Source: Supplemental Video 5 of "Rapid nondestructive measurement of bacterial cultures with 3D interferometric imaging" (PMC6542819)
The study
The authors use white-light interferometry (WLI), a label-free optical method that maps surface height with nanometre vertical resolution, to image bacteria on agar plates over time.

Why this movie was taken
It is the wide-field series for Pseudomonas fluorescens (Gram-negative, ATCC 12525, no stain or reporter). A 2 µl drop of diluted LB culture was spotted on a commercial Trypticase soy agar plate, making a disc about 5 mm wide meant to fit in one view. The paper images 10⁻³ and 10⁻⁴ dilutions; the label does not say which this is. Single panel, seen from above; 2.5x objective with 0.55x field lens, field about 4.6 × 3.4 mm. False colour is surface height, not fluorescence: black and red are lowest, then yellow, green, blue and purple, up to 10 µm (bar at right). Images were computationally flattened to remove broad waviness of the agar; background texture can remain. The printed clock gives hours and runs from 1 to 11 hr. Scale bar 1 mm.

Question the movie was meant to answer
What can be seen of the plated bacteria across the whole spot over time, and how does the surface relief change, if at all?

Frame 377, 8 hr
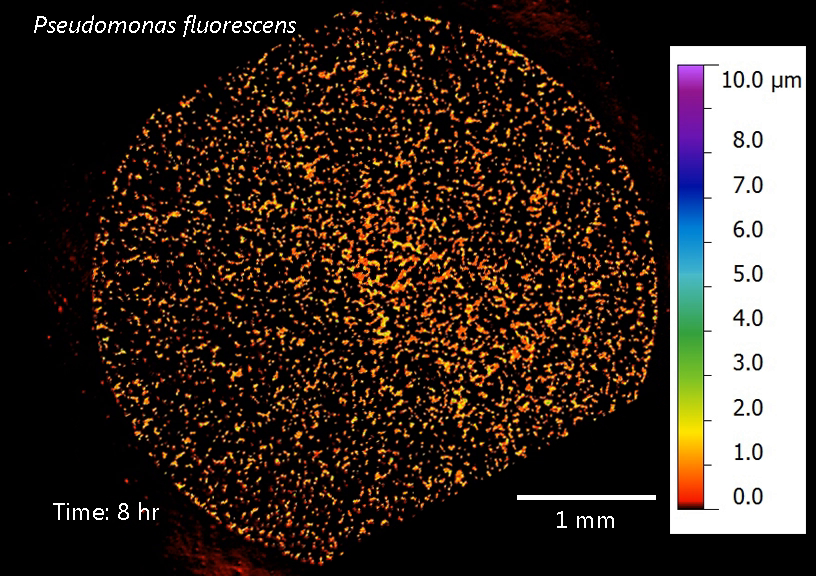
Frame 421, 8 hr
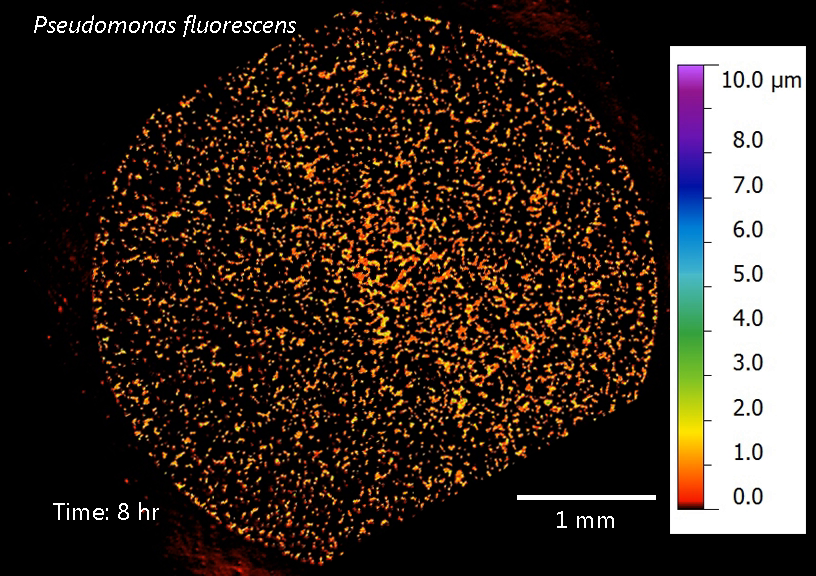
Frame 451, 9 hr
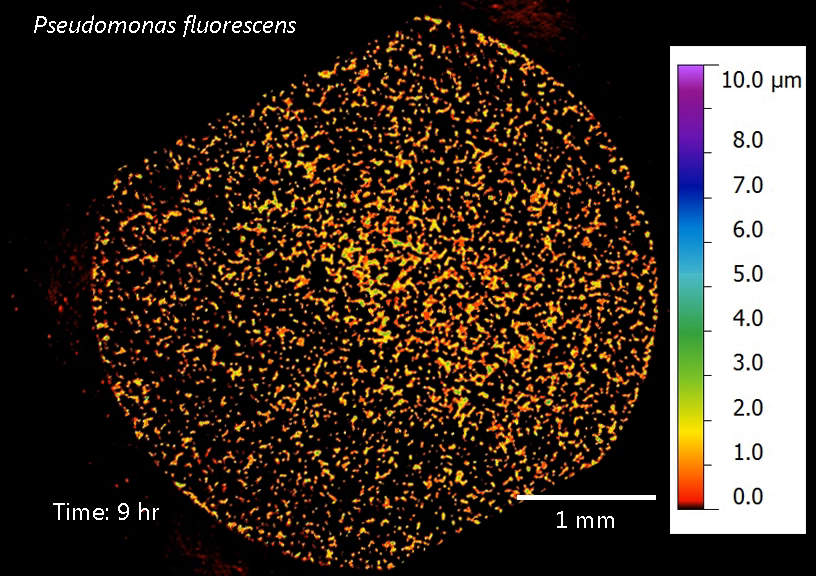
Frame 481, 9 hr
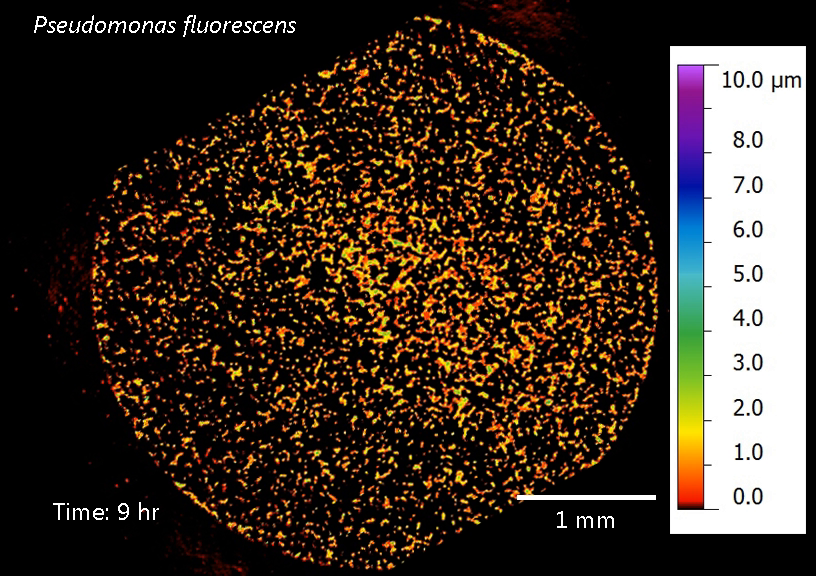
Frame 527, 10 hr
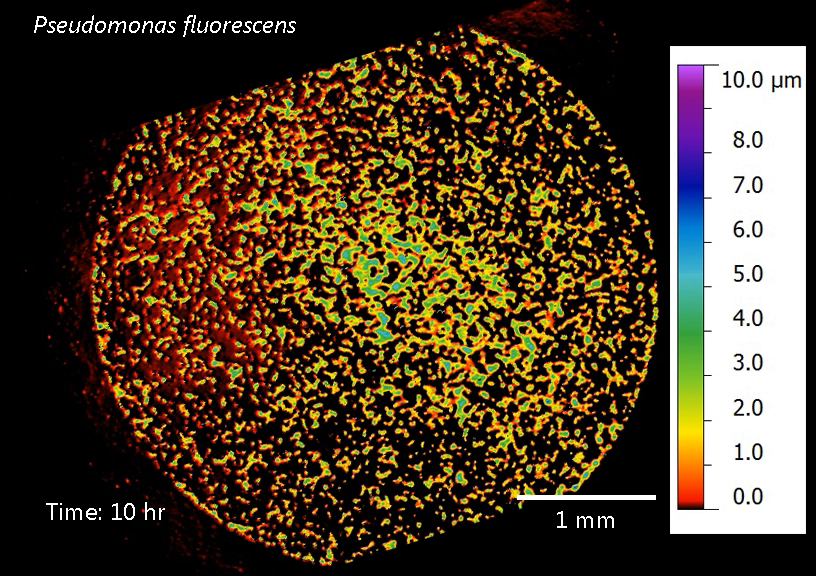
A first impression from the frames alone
Relief and coverage change little from 8 to 9 hr, then jump from 9 to 10 hr across the spot. Seen: the 8 and 9 hr maps look similar in coverage, with a modest height increase. At 10 hr strands are wider and many central tops rise from about 1.5 µm to 2-5 µm, followed by another large rise at 11 hr. Steady exponential division should not give a near-pause and then a burst. Inference: a spot-wide change could be involved, such as loss of free edge as colonies connect, density-dependent extracellular polymer production, or osmotic uptake of water into matrix. Hourly sampling and map-by-map flattening could also create the irregularity.

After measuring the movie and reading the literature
Apparent 9-hour growth pause may be measurement irregularity
In one filmed spot of Pseudomonas colonies, measured volume rose only about a third from the 8 to the 9 hour picture and then doubled by 10 hours; separate colonies show this as well as merged ones, so merging does not explain it, and one low 9-hour map from imaging time, temperature or levelling is the likeliest but unproved reason.

What cannot be tested comes first: the true imaging times, the plate temperature, the unflattened heights and the cell numbers are not in these files. The cause below is inferred.

A spot of Pseudomonas fluorescens grows from scattered microcolonies into a connected mesh between 7 and 11 hours. The first reader noticed that the 8 and 9 hr maps look alike while 10 hr looks much taller, and suspected a spot-wide biological change.

The irregularity is there, but milder than described, in one spot with one still per hour. Mean decoded height rises 1.63-fold from 7 to 8 hr, 1.36-fold to 9 hr, 2.21-fold to 10 hr and 1.74-fold to 11 hr. Growth never stopped, and the 6-7 hr step (2.37) is as big as the 'burst'. On one exponential through five maps, only 9 hr is out of line, about 19% low. Coverage alone does not single it out. All five zones show the pattern.

If merging caused the jump, colonies that stay alone should be smooth. They are not: isolated sites grew 1.23-fold and then 2.03-fold (367 sites chosen at 7 hr) or 2.11-fold (626 chosen at 10 hr). Merged sites grew faster in both steps, so crowding may add something. Neither other movie measured (0 of 2) shows a matching pause; the single P. fluorescens colony even has the opposite order, though on another plate and in a rough perspective view.

Ordinary causes are likelier. In equivalent minutes of steady growth, the steps from 6-7 to 10-11 hr are 97, 54, 34, 88 and 62; values read from the paper's volume graph give 124, 48, 32, 66 and 61. A shared early picture or cooler hour would do this, yet the graph's 9 hr point lies near the authors' fit. Levelling is the other candidate, since every map had its own polynomial removed and the 11 hr centre looks lower in Fig. 6 than in the movie. The tests are mixed. A vertical offset fits the 9 hr map better than rescaling, but at 0.08 µm it is a third of what the volume needs; rescaling fits 8 and 10 hr better, and refitting every map alike leaves the pattern in place.

Polymer production, swelling or a real slowdown remain open, since nothing here counts cells or matrix; swelling is known in other species. But one low time point, faintly visible in the authors' own graph, is weak ground. I judge it, at about 65%, a sampling or processing irregularity on ordinary exponential growth.

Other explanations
1. Loss of free edge by merging as cause of pause and burst (about 3%). Against: 367 and 626 isolated sites show both (1.23, then 2.03-2.11), and Fig. 7B, probably mostly separate colonies, has a milder form. For: merged sites grow faster in both steps (1.44-1.46, then 2.37-2.40), so density or merging may add height; neighbouring material, resolution and levelling could do the same.

2. Spot-wide polymer production or water uptake (about 15%). For: would hit zones and isolated colonies alike; the 10 hr map fits a x1.28 height rescaling; the authors propose polymer secretion in a microcolony at 6-6.5 hr (Fig. 9); swelling is known in other species. Against: Video 2 shows no matching burst; a burst alone does not explain a low 9 hr map. Untested: no matrix measure, cell count or mutant.

3. A true short growth slowdown such as a nutrient switch, then recovery (about 15%). For: spot-wide, and Fig. 7B has a weak slow step at the same clock time. Against: one time point, no match in Video 2 (different plate), recovery faster than the mean rate. Untested.

4. Colour-scale change or sideways misregistration (about 2%). Colour bars look alike; whole-disc shifts between hours at most about 0.5 px.

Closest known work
Nearest: PMC6542819 (source; opened): Fig. 7B shows exponential P. fluorescens volume growth with a small unremarked slow 8-9 hr step. What is left beyond it is only the sharper 9-10 hr rise in this one dense spot, of untested cause.
PMC10667634 (opened, passages read): P. putida microcolonies go from one layer to a pyramid under mechanical pressure; same: vertical transition in a related species; differs: no synchronous pause in the passages.
PMC5569112 (opened, passages read): matrix osmotic pressure swells V. cholerae colonies; mechanism of one rival, but days-old colonies of another species.
PMC12247187 (opened, passages read): model of vertical biofilm growth with more growth in short colonies; no pause then burst seen in the passages.
PMC6411370 (search opening only): E. coli colony establishment on hard agar driven by mechanics.

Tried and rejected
RGB nearest-colour inversion (blended pixels mapped to false heights; replaced by hue). Isolated sites chosen at 8 hr, which biases the 8-9 hr step by regression to the mean; repeated with sites chosen at 7 and 10 hr, same result. A pure vertical offset: best at 9 hr but too small for the volume, and worse than rescaling at 8 and 10 hr. Uniform polynomial refit: does not remove the pattern. Merging as cause: isolated sites speak against it. Sideways drift and colour-bar change: checked, not enough. Fig. 6 was compared with the movie only by eye, as figures could not be loaded for measurement. Hue heights at colony edges are approximate; ratios matter more than absolute values.

